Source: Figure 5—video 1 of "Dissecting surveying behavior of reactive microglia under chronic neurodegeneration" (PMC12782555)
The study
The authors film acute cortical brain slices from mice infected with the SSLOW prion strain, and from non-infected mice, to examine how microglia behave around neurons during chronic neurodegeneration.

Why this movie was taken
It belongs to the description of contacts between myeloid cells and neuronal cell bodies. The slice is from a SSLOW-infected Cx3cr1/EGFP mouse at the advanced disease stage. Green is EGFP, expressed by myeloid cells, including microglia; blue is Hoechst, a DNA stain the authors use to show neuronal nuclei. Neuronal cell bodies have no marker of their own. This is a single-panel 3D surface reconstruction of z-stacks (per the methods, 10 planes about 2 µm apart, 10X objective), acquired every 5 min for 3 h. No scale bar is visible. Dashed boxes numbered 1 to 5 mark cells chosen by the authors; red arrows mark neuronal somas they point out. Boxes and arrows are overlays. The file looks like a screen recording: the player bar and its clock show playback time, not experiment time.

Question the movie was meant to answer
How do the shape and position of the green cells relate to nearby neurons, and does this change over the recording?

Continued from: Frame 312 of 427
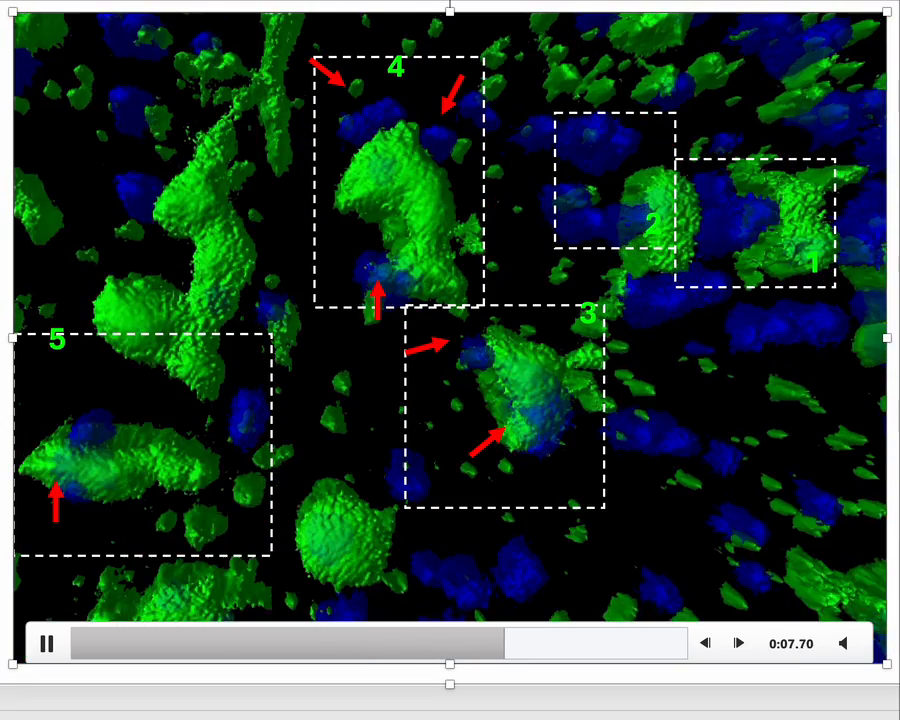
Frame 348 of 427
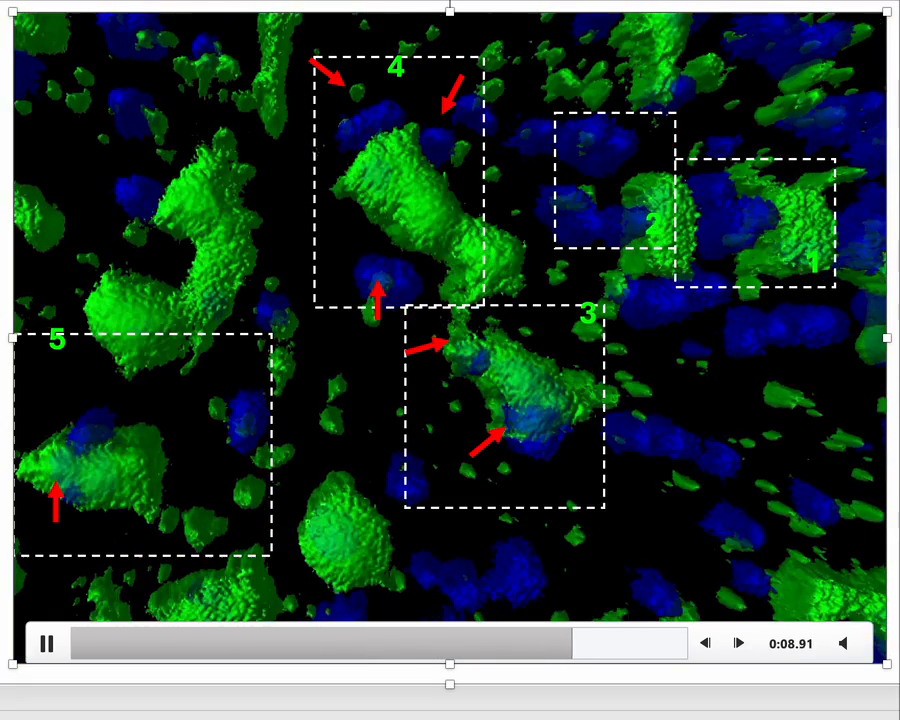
Cell 4 releases the lower arrowed nucleus again, moving its bulk into a new arm on the opposite side. Over roughly 20 min, if the bar spans 3 h, its limb first spreads across about a third of the nucleus, then narrows to a point at the nuclear edge while a side arm grows away from it. The arm shrinks as a thin foot covers part of the nucleus, and finally the foot withdraws and body and arm form one thick column. This alternation fits limbs competing for shared cytoplasm and actomyosin, and again suggests intermittent sampling.

Cell 3 keeps shuttling: it uncovers, partly recovers and again exposes its lower nucleus, while its upper end curls around the other arrowed nucleus and sends a thin strand up to the end of cell 4's column. No position over either nucleus is held for long.

Cell 5 withdraws its arm without regrowing it, yet its compact body stays over its nucleus. The unboxed pair remains joined, but the upper cell loses its link to the long process. Cell 1 fills its waist while keeping a cupped face; cell 2 changes little.

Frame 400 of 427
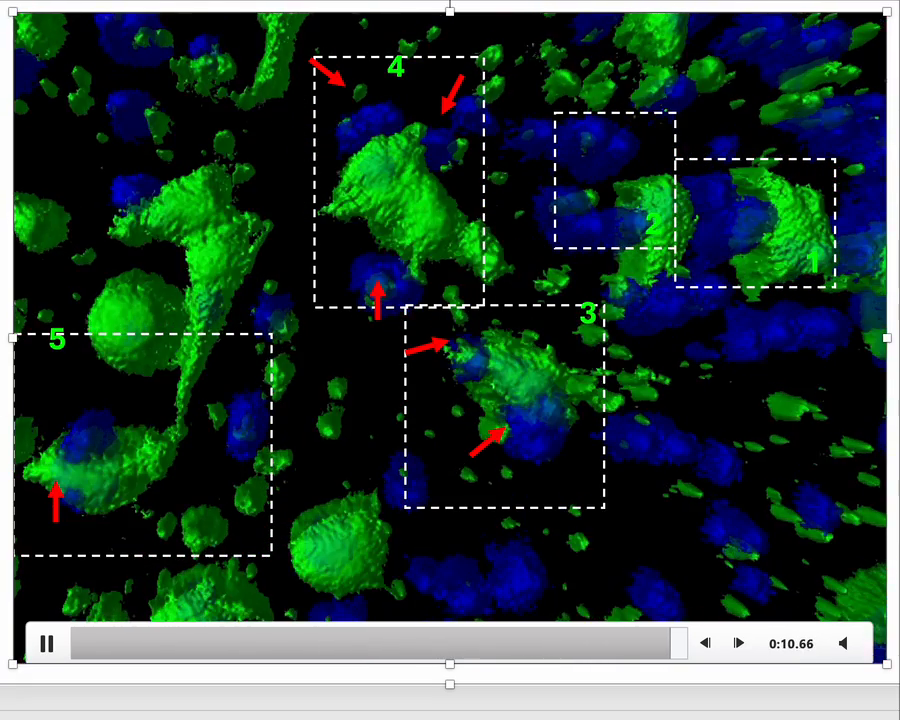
Cell 5 and the upper cell of the unboxed pair extend toward each other until their processes meet, over roughly 25-30 min if the bar spans 3 h. The upper cell first lets go of its lower partner, which rounds up, then draws out a taper, probably by actin-driven protrusion. Cell 5 regrows an arm toward it, and the two tips touch. Cell 5 then pulls its arm back, leaving a tiny gap, while the upper cell lengthens its taper almost to cell 5's body; a short stub from cell 5 closes the gap again. The contact therefore moved along and briefly parted, which fits touching processes better than fusion. Cell 5 still sits over its arrowed nucleus, so it reaches out without giving up that position.

Cell 4 alternates again: its limb thickens onto the lower nucleus as its opposite arm shrinks, withdraws as that arm refills, then returns and narrows to a stub. These further visits support intermittent sampling by limbs that share cytoplasm.

Cell 3 extends and fragments its side process and uncovers most of its lower nucleus. Cell 1 deepens its cup around its neighbouring nucleus, though enclosure remains unproven.

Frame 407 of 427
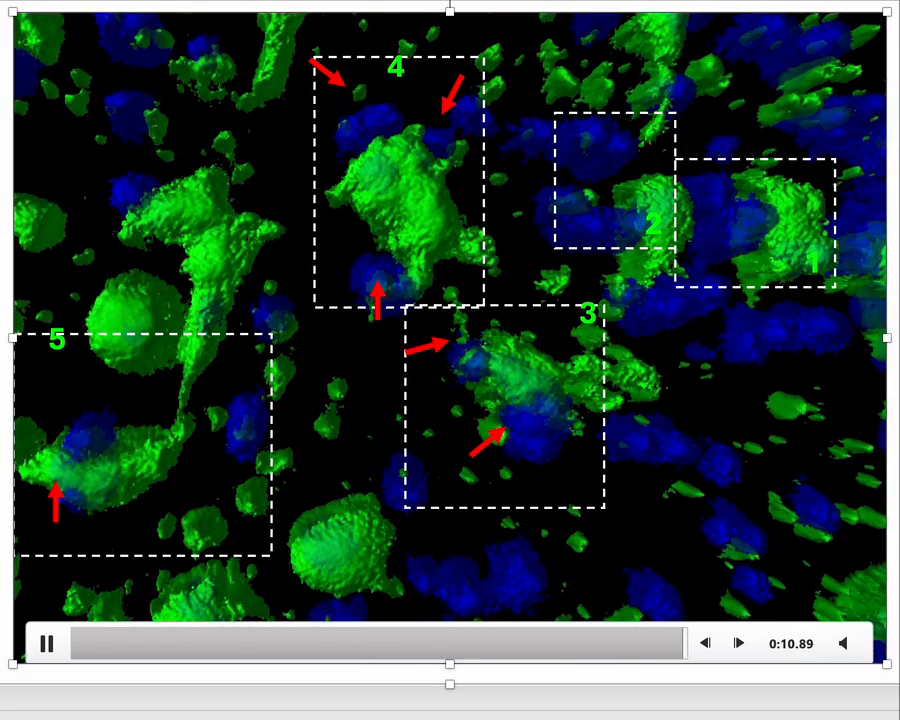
Cell 4 returns bulk to the limb beside the lower arrowed nucleus. Within a single displayed update, about 4 min of bar time if the bar spans 3 h, the stub swells and lengthens along the nuclear edge while the opposite arm shortens, again fitting limbs that share cytoplasm under actomyosin control. The cell also joins a nearby fragment into a short arm beside the upper right arrowed soma, so sampling one neighbour does not exclude reaching toward another.

Cell 3 turns its broken side process into a thick, continuous arm and uncovers more of its upper nucleus, which stays in place. The re-formed strand between cell 5 and the unboxed cell persists as that cell lengthens a sideways point. Cell 1 draws back its upper arm, making its cup shallower, while the myeloid cell above cell 2 again lowers a process toward the nuclei there, as it has several times before. Close to the recording's end, remodelling continues at nearly its earlier pace: about 18% of the myeloid surface still changes per update, against about 22% early on.

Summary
In this prion-infected cortex, reactive myeloid cells, mostly microglia, continually reshape around nearly stationary nuclei. The boxed cells stay roughly in place, but at least one unboxed neighbour moves away. Actin-driven protrusion balanced by actomyosin contraction probably drives this. Times assume the player bar spans 3 h; the movie steps through about 70 time points, twice the number expected for 3 h at 5 min, so real times could be up to double.

At 0 min, cell 1 is cupped toward a nucleus, cell 4 is elongated and cell 3 is bridged to a neighbour. By about 16 min, cell 3's bridge has gone and cell 4 has branched. By about 27 min, cell 3's former partner has moved more than one nuclear diameter after drift is subtracted, and the swollen end of another cell's bridge has become a limb of cell 4. Between about 20 and 75 min, cell 4 shifts bulk between limbs, while cell 5 settles over its arrowed nucleus and extends and retracts an arm. From about 80 min, cell 4 repeatedly releases and revisits its lower nucleus. Cell 3 shuttles between two nuclei, covering about a third of the lower one near 125 min before uncovering most of it. Cell 1's cup collapses and re-forms. Near 170 min, cell 5 and a neighbour touch, part briefly and rejoin by a strand. Remodelling slows only slightly.

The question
The movie answers partly. Shape clearly changes over the recording, while boxed cells mostly stay near the same nuclei. Contacts differ: cell 5 stays over its arrowed nucleus, with a second Hoechst body at its opposite edge (frames 222, 312, 407), cell 4 touches its lower nucleus intermittently (released in frame 242, back by 275), and cell 3 varies its coverage (frames 110, 312, 407). Cell 1 faces its nucleus as a cup that comes and goes (frames 1, 130, 407). No boxed cell clearly migrates from one neuron to another. Because neuronal bodies are unlabelled, Hoechst surfaces grow throughout and myeloid surfaces are thresholded, the movie cannot establish that each nucleus is neuronal, when early contacts began, or that any soma is enclosed. In fixed cortex from such mice, envelopment is usually partial (PMC11601909).

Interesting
1. Cell 4's limbs often alternate, one swelling as another shrinks, with repeated returns to one nucleus. This could mean shared cytoplasm and cortical tension, plus a local neuronal cue. The alternation is moderately certain, the cue weakly so. Measure limb volumes, compare visits with randomised positions, label neuronal somas, and block myosin II or purinergic receptors such as P2Y6; P2Y12 is a weaker target because reactive microglia in prion disease lose it (PMC13365027).

2. Hoechst-stained objects rise from about 1% to 16% of the field. The non-infected slice shows the same kind of rise, including inside EGFP-positive cells, so it need not be a disease effect, and Hoechst there also marks myeloid nuclei. Continued dye loading is likely, but a depth shift or damaged membranes could contribute. The increase is clear, its cause is not. Pre-stain to saturation, add a membrane-impermeant dye, and use a genetic neuronal nuclear marker.

3. Myeloid cells repeatedly join and separate, a swelling changes which cell it is attached to, and cell 5 and its neighbour extend toward each other. This could be mutual sensing, chance meeting or, for the swelling, a hidden thin link. Separations make lasting fusion unlikely, but transfer of material is untested. Photoconvert one cell to test cytoplasmic transfer, and compare contact rates with non-infected slices.

